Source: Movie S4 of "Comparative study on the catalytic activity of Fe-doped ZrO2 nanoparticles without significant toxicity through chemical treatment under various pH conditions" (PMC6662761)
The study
The authors make Fe-doped ZrO2 nanoparticles (about 20 to 34 nm) under acidic, neutral or basic conditions, add them to cultured human cell lines from skin (A431), lung (A549) and kidney (HEK 293T), and test uptake, toxicity and catalytic activity.

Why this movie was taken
It follows live cells given nanoparticles, to complement flow cytometry of particle content over days. It appears to be bright-field time-lapse from a live-cell imaging system, in grey, single panel, with no fluorescent marker visible. The paper identifies black specks inside cells in bright field as internalized nanoparticles. The yellow arrows were added by the authors to point out cells. The cell line is not stated for this movie (probably HEK 293T), nor are the nanoparticle variant, dose, frame interval or scale; no clock or scale bar is visible in the two frames seen. The file is labelled MovieS4, but its numbering within the set is not fully certain.

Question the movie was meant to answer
What happens over time to the nanoparticles associated with the cells, and does their amount or position change?

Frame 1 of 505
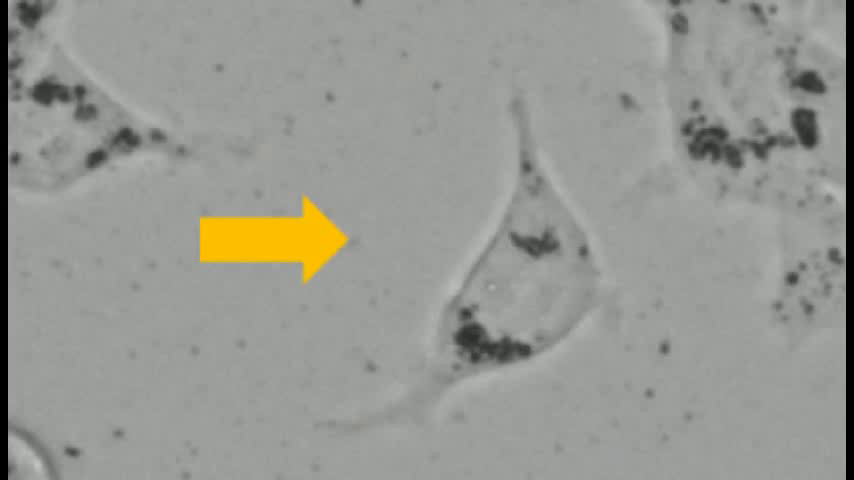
These are living human cells attached to a culture surface and exposed to Fe-doped ZrO2 nanoparticles. Single 20–34 nm particles are far too small to resolve here, so each dark speck must be an aggregate dense enough to block or scatter light. In other cultured cells, such aggregates bind the plasma membrane, enter by endocytosis or macropinocytosis, and travel along microtubules in endosomes that fuse into lysosomes near the nucleus. Metal oxides are often poorly degraded there, so a cell's load can fall only by exocytosis or by being shared between daughters at division. The movie can test whether load and position change.

Uptake is already well advanced. The arrowed cell is spread and bipolar, with a tapering process at each end, so it is adherent and shows no blebbing or rounding. Its cargo is concentrated in two clumps flanking a clear central region, probably the nucleus, with a few specks in the upper process, as expected for pooled late endosomes and lysosomes. Neighbouring cells carry similar clusters, whereas the bare substrate holds only small scattered specks, so cells have concentrated the material. One bright-field image cannot exclude aggregates stuck to the cell surface; shared movement with the cytoplasm would favour internalization.

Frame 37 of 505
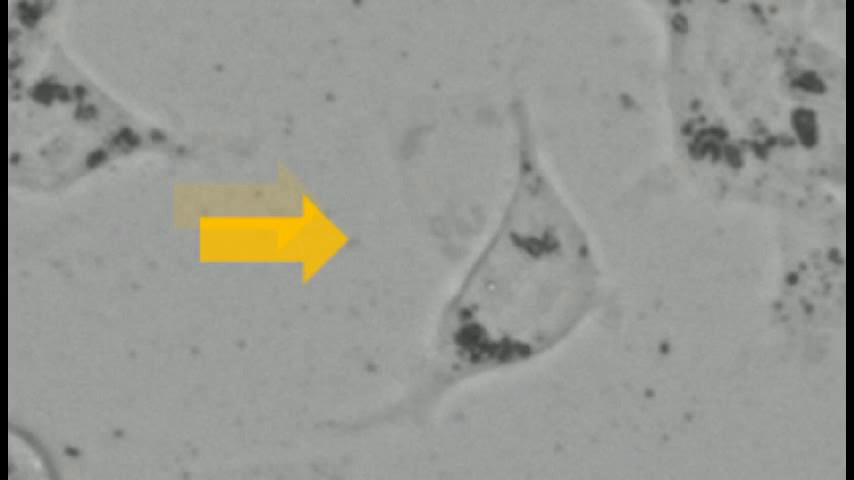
No change in the cell or its cargo can be claimed yet. The arrowed cell keeps the same outline, and its two clumps and the neighbours' clusters stay exactly in place. In living cells, loaded endosomes and lysosomes normally jiggle and shuttle along microtubules, so this complete stillness most likely means one recorded image is being held. It is not evidence that the cargo is immobile.

At the end, a faint second cell appears beside the arrowed cell, with a clump near each upper corner and a ring-like group at its lower end, along with a second, shifted arrow. This is a dissolve into a later time point, not a new cell arriving or material being released. The shifted arrow suggests it is the same cell, which would have crawled about a cell width while its two clumps became several. If the next image confirms that, cargo travelling with the cell would support firm association and probably internalization. The faint overlay cannot be used to judge particle load.

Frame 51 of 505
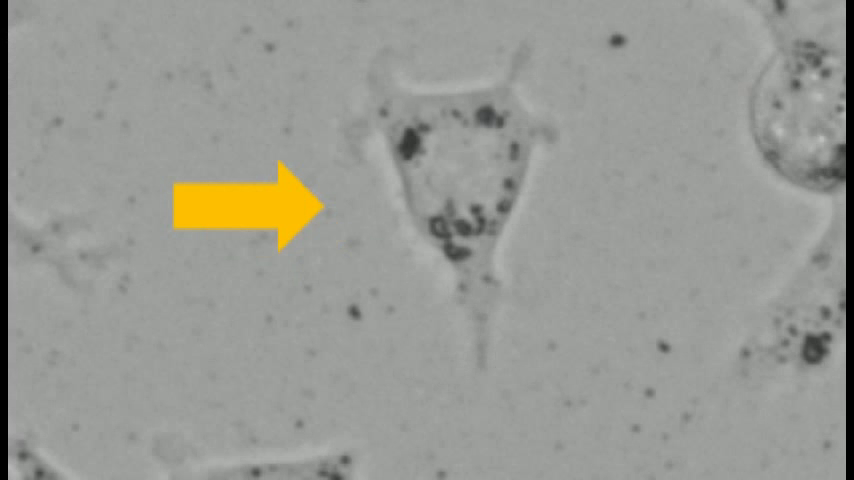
The arrowed cell has probably crawled about one cell width and carried its cargo with it. Isolated specks below and to the side of it keep their places on the substrate, so the field itself has not shifted. The cell is now wedge-shaped, with two anchored front corners joined by a concave edge and a thin rear process, which suggests actomyosin tension between adhesions and a trailing tail. Identity rests on the arrow, as the dissolve skips an unknown interval.

The cargo has also rearranged: two clumps at the front corners, beads along one side and ring-like bodies behind the clear nuclear area. Probably microtubule motors repositioned and split endosome clusters. Rings could be vesicles with aggregates lining their membranes, or a focus effect. The summed darkness of its aggregates stays within about a tenth to a quarter of the first image, depending on how dark a body must be to count, so particle loss is not established. Neighbours have moved too, and a particle-bearing cell at the edge is rounded, perhaps in mitosis or detaching.

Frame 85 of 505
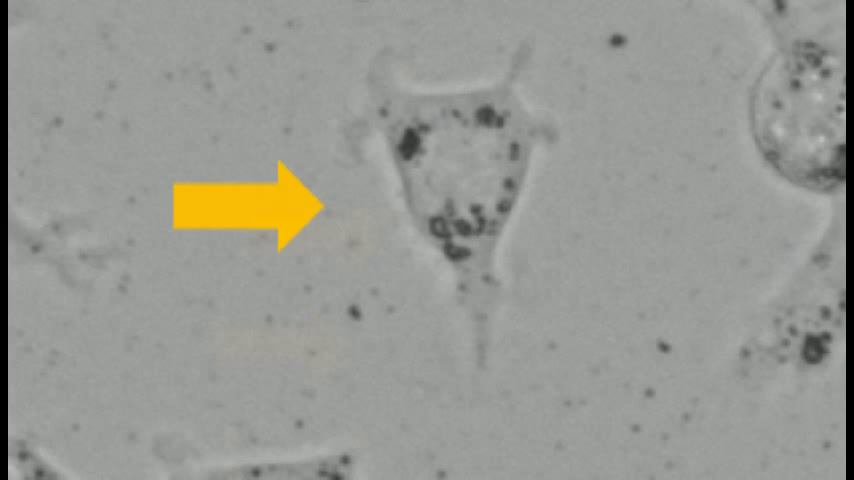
The cell and its cargo show no change over this interval. The wedge-shaped outline, the clumps at the front corners, the beads along one side and the ring-like bodies behind the nuclear area all keep their exact places, and the rounded neighbour has neither flattened nor pinched in two. Living endosomes would jiggle and a membrane edge would ruffle, so this is again one recorded time point being held. It therefore says nothing about whether particles are being transported, released or retained, nor how long the neighbour stays round.

Two very faint tinted patches now appear on bare substrate beside the cell and behind it. They are the start of a dissolve to the next image, not secreted material. Two separate patches may mean the authors mark two cells next, possibly daughters of this one. If so, division would share the aggregates between them and lower the load per cell without any exocytosis, but no division is visible yet.

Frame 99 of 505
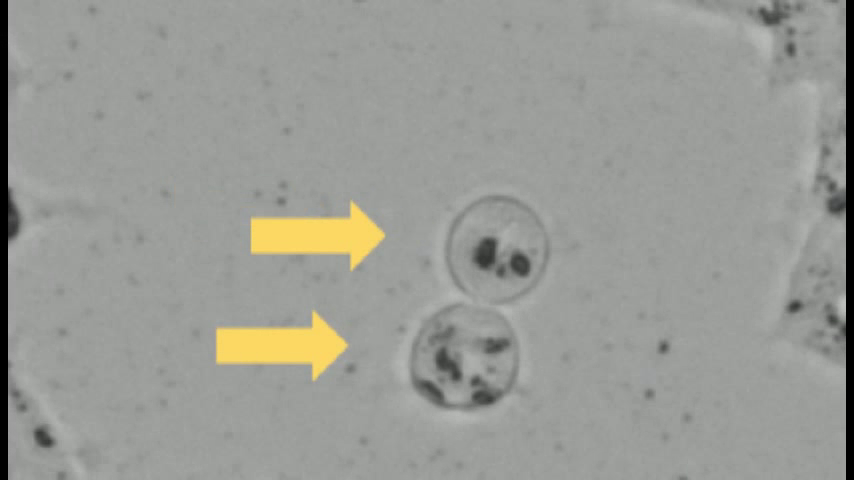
The arrowed cell has probably divided: two smooth, round cells of nearly equal size now touch where its rear half lay, and the authors mark both. In other cultured cells, mitotic entry loosens adhesions and stiffens the cortex, so daughters stay round until they respread. Neither rounding nor furrowing was recorded, because the dissolve skips that time, so two unrelated cells meeting remains possible. Neither cell shows blebs, which argues against apoptosis.

Both cells hold aggregates, packed differently: the upper has two compact clumps and a few specks, while the lower has more, smaller ones, several against its edge. By summed darkness the split is only modestly unequal, the upper cell holding a little under half. Together they match the single cell's load to within about a tenth, as expected if division shared the cargo without releasing it. In other cells, such sharing halves the load on average and is often unequal [PMC7671523]. Darkness is only a rough proxy, since rounding stacks cargo in depth.

Three substrate specks keep their places, while two larger ones have gone, taken up or washed off. The rounded neighbour is no longer there; flat, particle-bearing cells occupy that edge, so it may have respread or moved away.

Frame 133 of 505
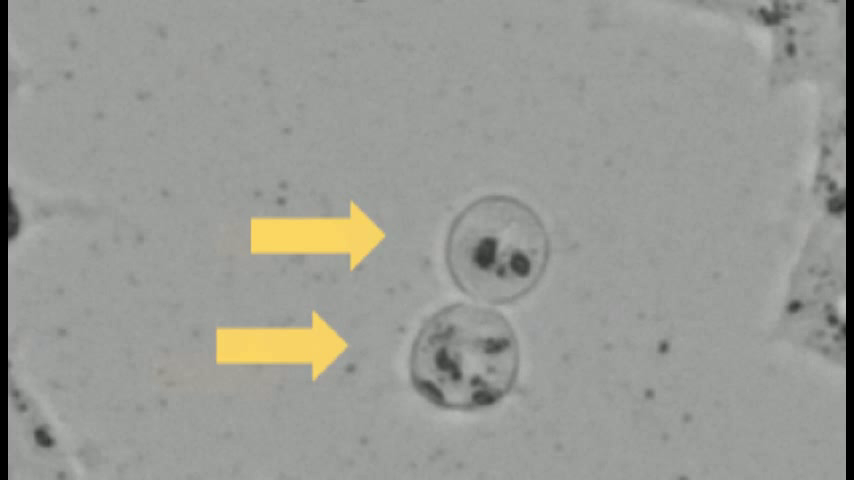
The two round cells and their cargo show no change over this interval. Their outlines, the paired clumps in the upper cell and the clumps along the lower cell's edge stay exactly in place. Live endosomes would jiggle, so this is again one recorded time point being held, and it says nothing about transport, release or how long the cells stay round.

Each cell has its own complete outline and they meet only at a narrow contact. If they are sisters, furrow ingression is therefore essentially finished, though a thin midbody bridge could persist unresolved.

Very faint tinted patches at the end, beside the upper marker and beyond the lower one, begin another dissolve. They are displaced by different amounts, so the authors probably go on to mark the same two cells, each in a new position or shape. Respreading with particles still inside both would support division and inherited cargo, but neither is visible yet.

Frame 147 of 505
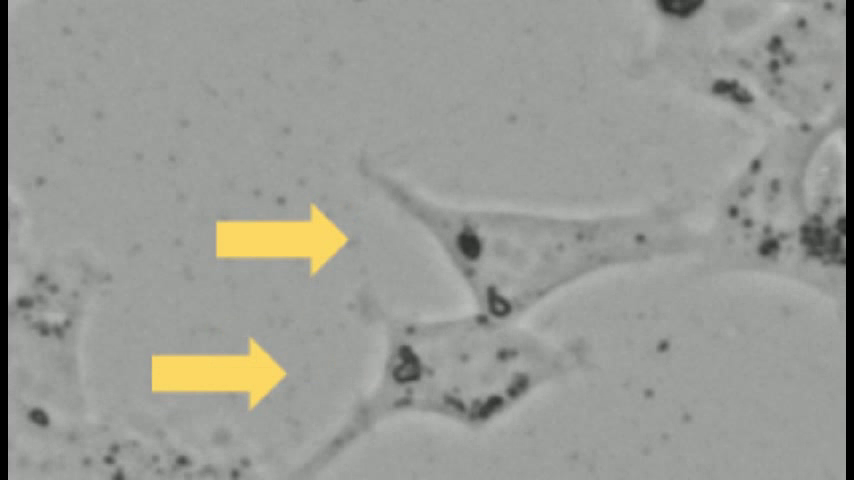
Both marked cells have respread, which strengthens the reading that they are newly divided daughters. The two smooth spheres are now flat and angular, with concave edges strung between drawn-out processes, as expected when post-mitotic cells rebuild integrin adhesions and pull on them with actomyosin. The upper cell sends one process outward and a long one toward the particle-laden neighbours, while the lower has a long trailing process. They still touch at a corner, where a midbody bridge could remain unseen.

The cargo stayed with them through this shape change, favouring internalization, and remains unequal. The upper cell holds one compact clump, a ring-like body at the contact and a few specks; the lower keeps a clump at one side and a chain along its opposite edge. Motors probably repositioned the endosomes as microtubules reorganized. By summed darkness the upper cell has about 40% and the lower about 60%, counting the contact ring with the upper. Flattened again, the pair together match the original spread cell to within about a tenth, so no substantial loss accompanied the presumed division. Spreading and focus still hide small changes, and the dissolve skips the respreading itself.

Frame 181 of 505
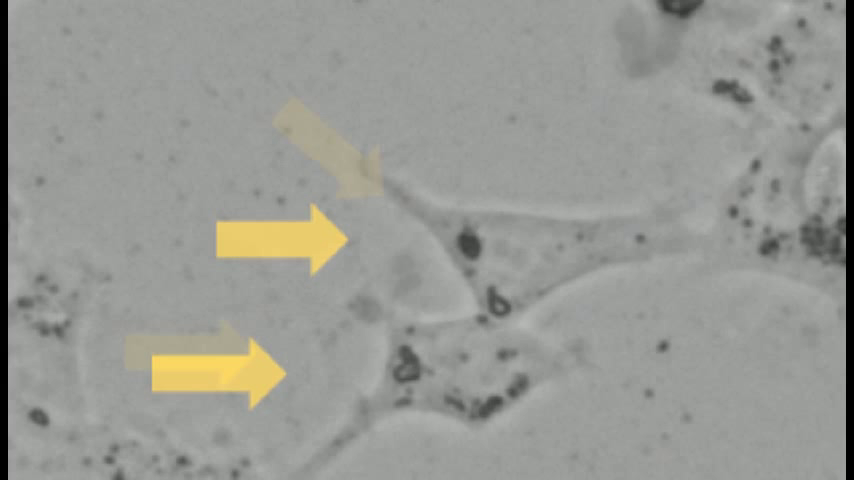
The two presumed daughters and their cargo show no change here. The clump and ring-like body in the upper cell, the clump and chain in the lower one, and the drawn-out processes all keep their exact places, so this is again one held time point, with no information on transport or release.

At the end a new dissolve begins: two faint dark patches appear on bare substrate just outside the cells' concave edges, with a larger smudge near the dense body by the neighbours. These belong to the next image and are not particles being expelled. The nearer two are probably cargo clumps in one or both marked cells after they have moved, and the large smudge may be a rounded or particle-rich cell. Both markers remain, shifted and one turned, so the authors probably keep following the same pair. If each cell still carries clumps after moving, that would favour retention; the ghost image is too faint to compare loads.

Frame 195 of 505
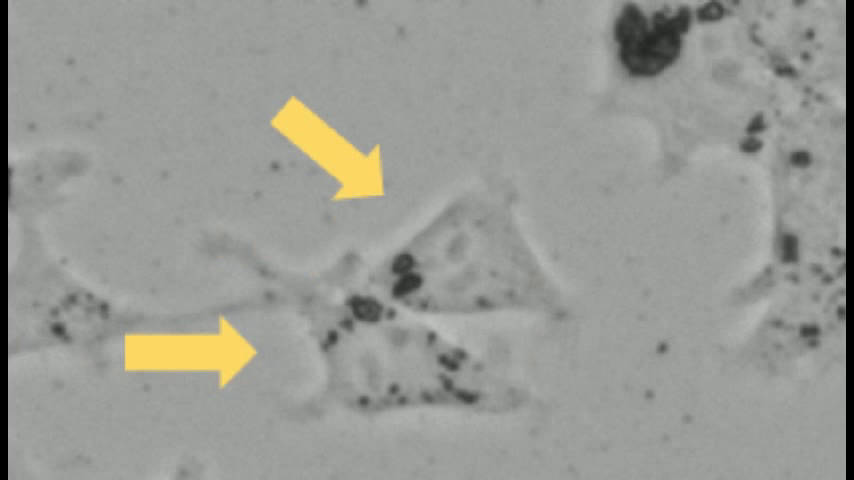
The two presumed daughters have retracted and reshaped while keeping their cargo, which again favours retention inside the cells over loose attachment. The upper cell has withdrawn its long process from the particle-laden neighbours, leaving bare substrate between them, and is now a compact triangle. The lower cell has lost its trailing tail. Adhesion turnover and actomyosin contraction probably drove this, but the dissolve skips the movement. Substrate specks beside the pair hold their places.

The upper cell now has two compact clumps at one corner instead of a clump and a separate ring, so its endosome clusters have probably been regrouped by motors. The lower cell still carries more, scattered bodies around a clear, probably nuclear, area. A large clump lies where the cells meet thin processes, one running from a neighbour, so its owner is uncertain. No clear loss is visible.

The smudge proves to be a dense aggregate mass on or in a neighbour, either a heavy load or particle-coated debris.

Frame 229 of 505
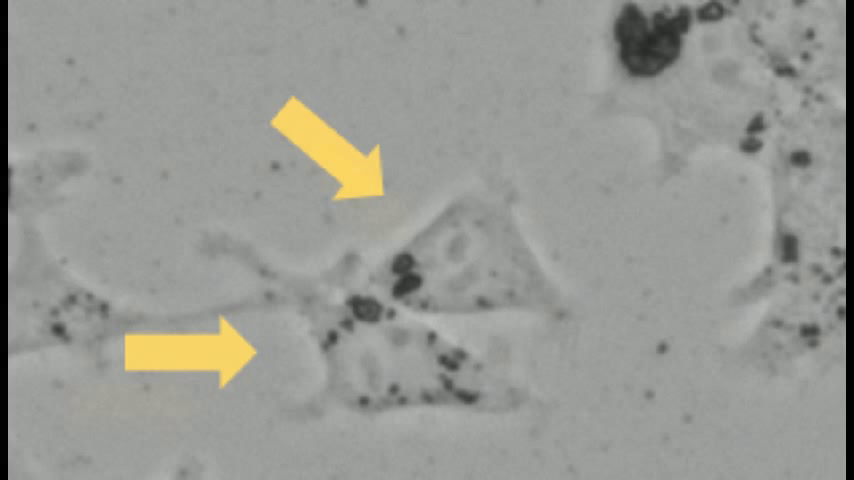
The two presumed daughters and their cargo show no change here: the paired clumps at the upper cell's corner, the scattered bodies in the lower cell and the neighbour's ring of specks all keep their exact places. This is again one held time point, so it cannot show whether endosomes are moving or releasing particles.

The held image does suggest where the cargo sits. The upper cell has pale grey, smooth-edged oval bodies in its clear centre, and the lower cell has similar ones, much fainter than the aggregates. They are probably nucleoli or nuclear outlines, which would fit interphase nuclei re-formed after division, with the dense clumps kept to the surrounding cytoplasm as expected for endosomes and lysosomes. Without a nuclear stain, vacuoles remain possible.

Very faint tinted patches near the upper marker's tip and below the lower marker begin another dissolve, so the authors probably follow the same pair after a modest shift.

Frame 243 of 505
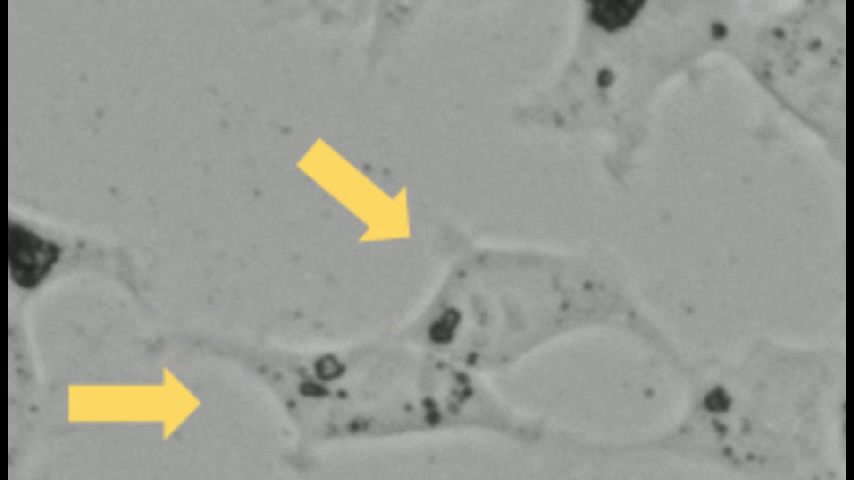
The two presumed daughters have stretched out again and joined their neighbours, while their cargo stays with them. The upper cell has changed from a compact triangle into a long arch. Its process and a neighbour's edge enclose bare substrate, probably as protrusion and actomyosin tension pull its edges between adhesions. Its paired clumps now form one bilobed mass beside the pale, probably nuclear, bodies, with finer specks on the far side; endosome fusion, overlap or focus could explain this.

The lower cell holds a ring-like body and a compact clump on one side of its clear centre and a cluster on the other. The ring probably is the clump of uncertain ownership, which would now assign it to this cell. No clear loss is visible.

A speck in the enclosed gap kept its place, but one in the upper process's path is gone, perhaps taken up or hidden. The neighbour's dense mass has shifted, so it is probably cell-bound and not fixed debris.

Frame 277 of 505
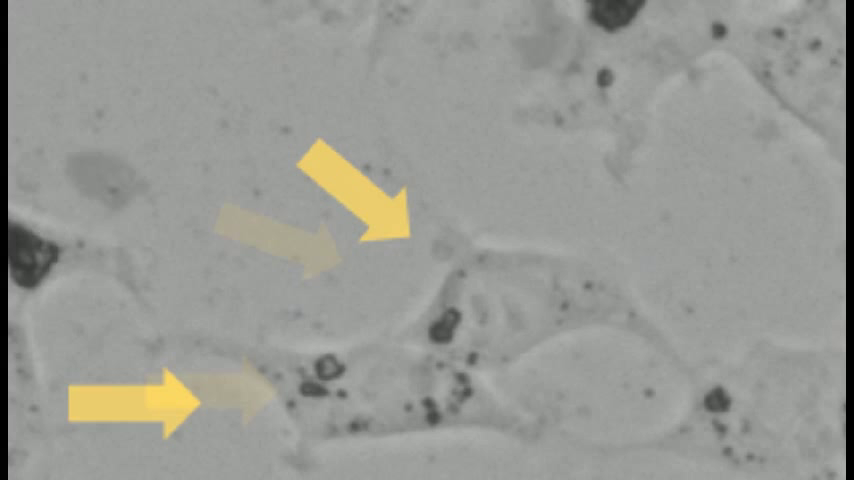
The two presumed daughters and their cargo show no change here: the bilobed mass in the upper cell, and the ring, clump and clustered specks in the lower one, all keep their exact places. As with the earlier pauses, one time point is being held, so it says nothing about endosome transport or release.

The next image is just dissolving in. Two broad grey patches appear near the neighbours' dense masses, one on bare substrate. They are probably those masses at later positions, and because they are offset in different directions, cell movement fits better than a shift of the whole field. Rounded, particle-rich cells are an alternative. A small ring-like patch at the upper cell's tip may be its bilobed clump after moving. The fading gap edge is only blending, not retraction.

The markers shift in opposite directions, so the pair has probably rearranged again. Retention can be judged only once the new image is clear.

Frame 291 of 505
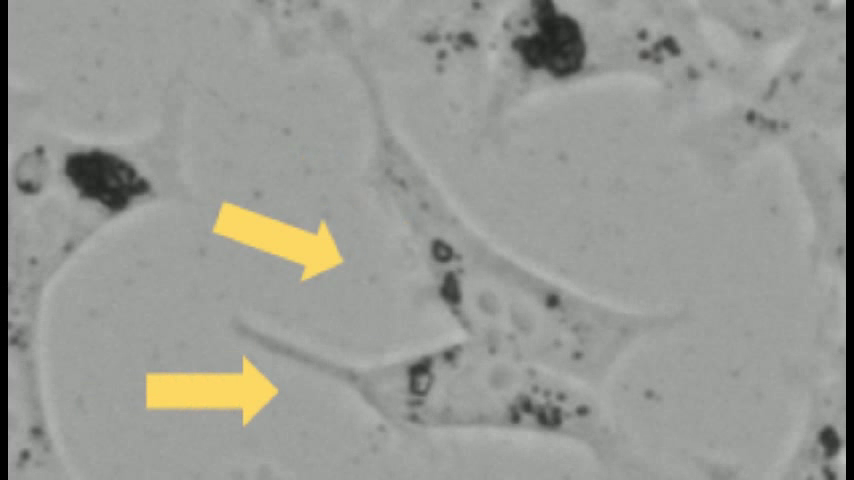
The presumed daughters have pulled away from one neighbour and reached toward others, still carrying their aggregates. The upper cell no longer encloses a gap with the particle-bearing neighbour beside it, which has moved off, and instead a long tapering process runs toward the distant cells. The lower cell's body has shifted under its sister, leaving a thin process with a free tip, either a retracting tail or a new protrusion. Adhesion turnover and actomyosin tension probably drive this; the dissolve hides the order.

The upper cell's bilobed mass is now a ring-like body and a clump, so overlap explains it better than fusion, although fission is possible. The lower cell's ring travelled with it, supporting its ownership, and its specks gather at the opposite side. In both, cargo flanks pale, probably nuclear, bodies.

The neighbours' dense masses moved in different directions while the gap's speck stayed put, favouring cell-bound material. Retention continues, without measurable loss.

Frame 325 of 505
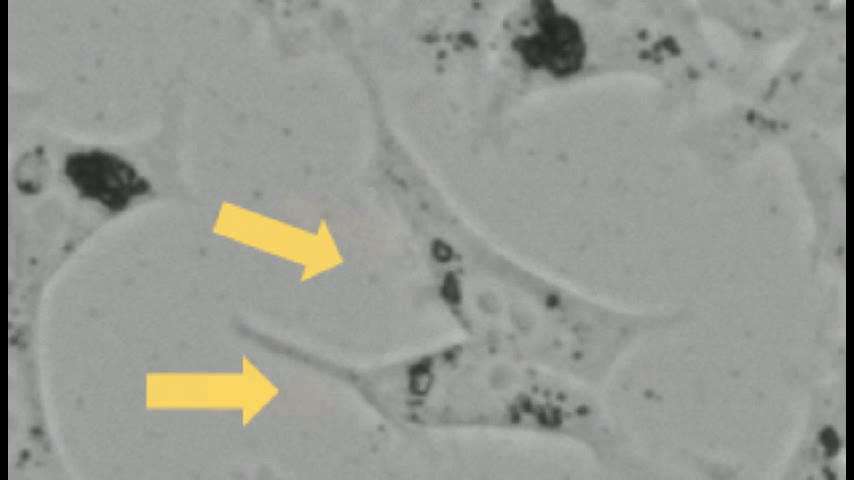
The two presumed daughters and their cargo show no change here: the ring and clump in the upper cell, the ring and clustered specks in the lower one, and the thin process with its free tip all keep their exact places. One time point is again being held, so the stillness says nothing about endosome transport or release, nor whether that process is retracting or extending.

The held image does offer a sense of scale. The upper cell has two pale ovals and the lower has one, each small compared with its cell, so they are probably nucleoli and not whole nuclei. The particle rings are about as large, which would make them micrometre-sized compartments, probably swollen or fused late endosomes or lysosomes with aggregates along the membrane, though a focus effect remains possible.

Faint tinted patches near both marker tips begin another dissolve, so the authors probably still follow both cells.

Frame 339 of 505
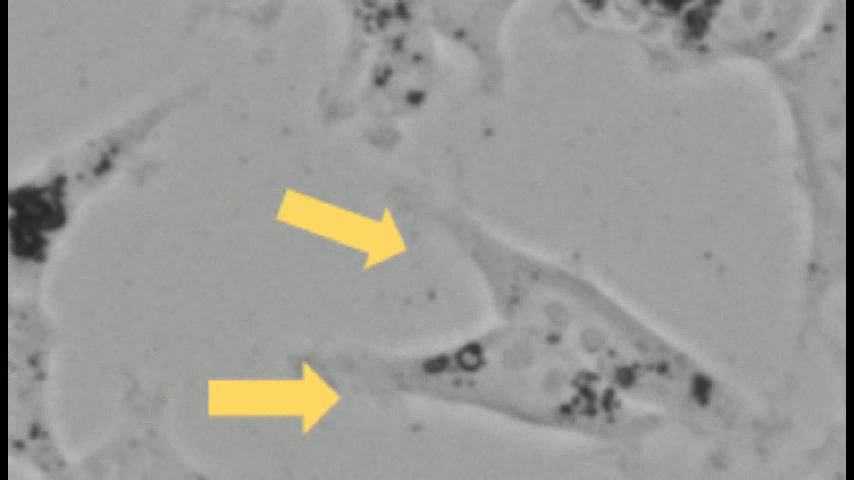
The two presumed daughters have shortened and packed together into one wedge, probably by tail retraction and actomyosin contraction, still carrying a large cargo. The upper cell's long process toward distant cells has mostly withdrawn, and the lower cell's thin free process is replaced by a broader taper. Four pale ovals now lie in the pair, still fitting a few nucleoli per nucleus, but the boundary between the cells is hard to trace.

Only one clear ring remains, beside a clump at the tapered end; earlier each cell had one. This makes my assignment of rings to particular cells unsafe: the other may have collapsed, left focus or joined the central cluster. A dense clump at the far end was probably moved there by motors or gained from a neighbour.

Small specks lie on bare substrate near the upper cell's former edge. Release is possible, but uncovered debris fits equally. The gap's long-lived speck has vanished now that the wedge reaches its spot, so the cells may have covered or taken it up. The pair's summed aggregate darkness is close to that of the original single cell, so retention still dominates.

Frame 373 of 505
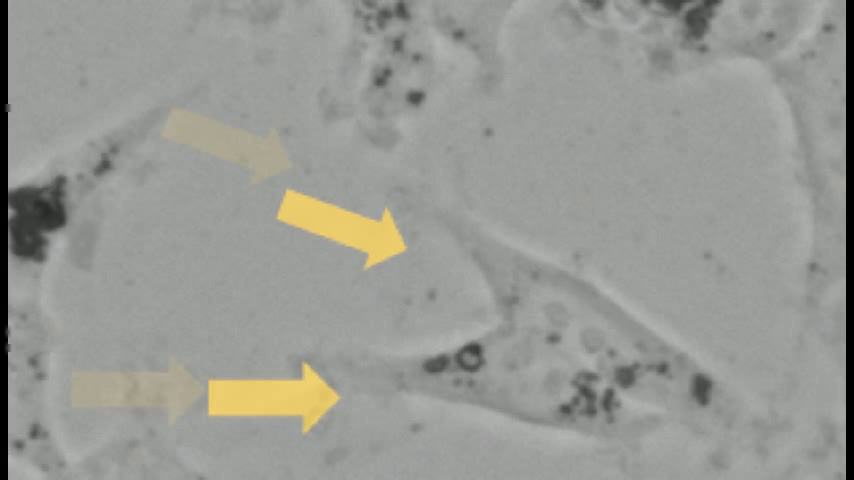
The two presumed daughters and their cargo show no change here: the wedge they share, the single ring beside its clump at the tapered end, the central cluster and the clump at the far end all keep their exact places. One time point is again being held, so it cannot settle whether the second ring collapsed or left focus, or whether the specks on bare substrate were released by these cells.

The next image is just starting to blend in. Both markers are displaced toward the neighbour with the dense mass, so the pair has probably crawled or extended that way, though marker placement alone cannot tell migration of the cell bodies from new processes. A faint elongated dark patch beside that neighbour's mass is probably the same mass after the neighbour moved or changed shape, not newly expelled material. The ghost is too faint to follow the pair's own cargo, so retention cannot yet be judged for this step.

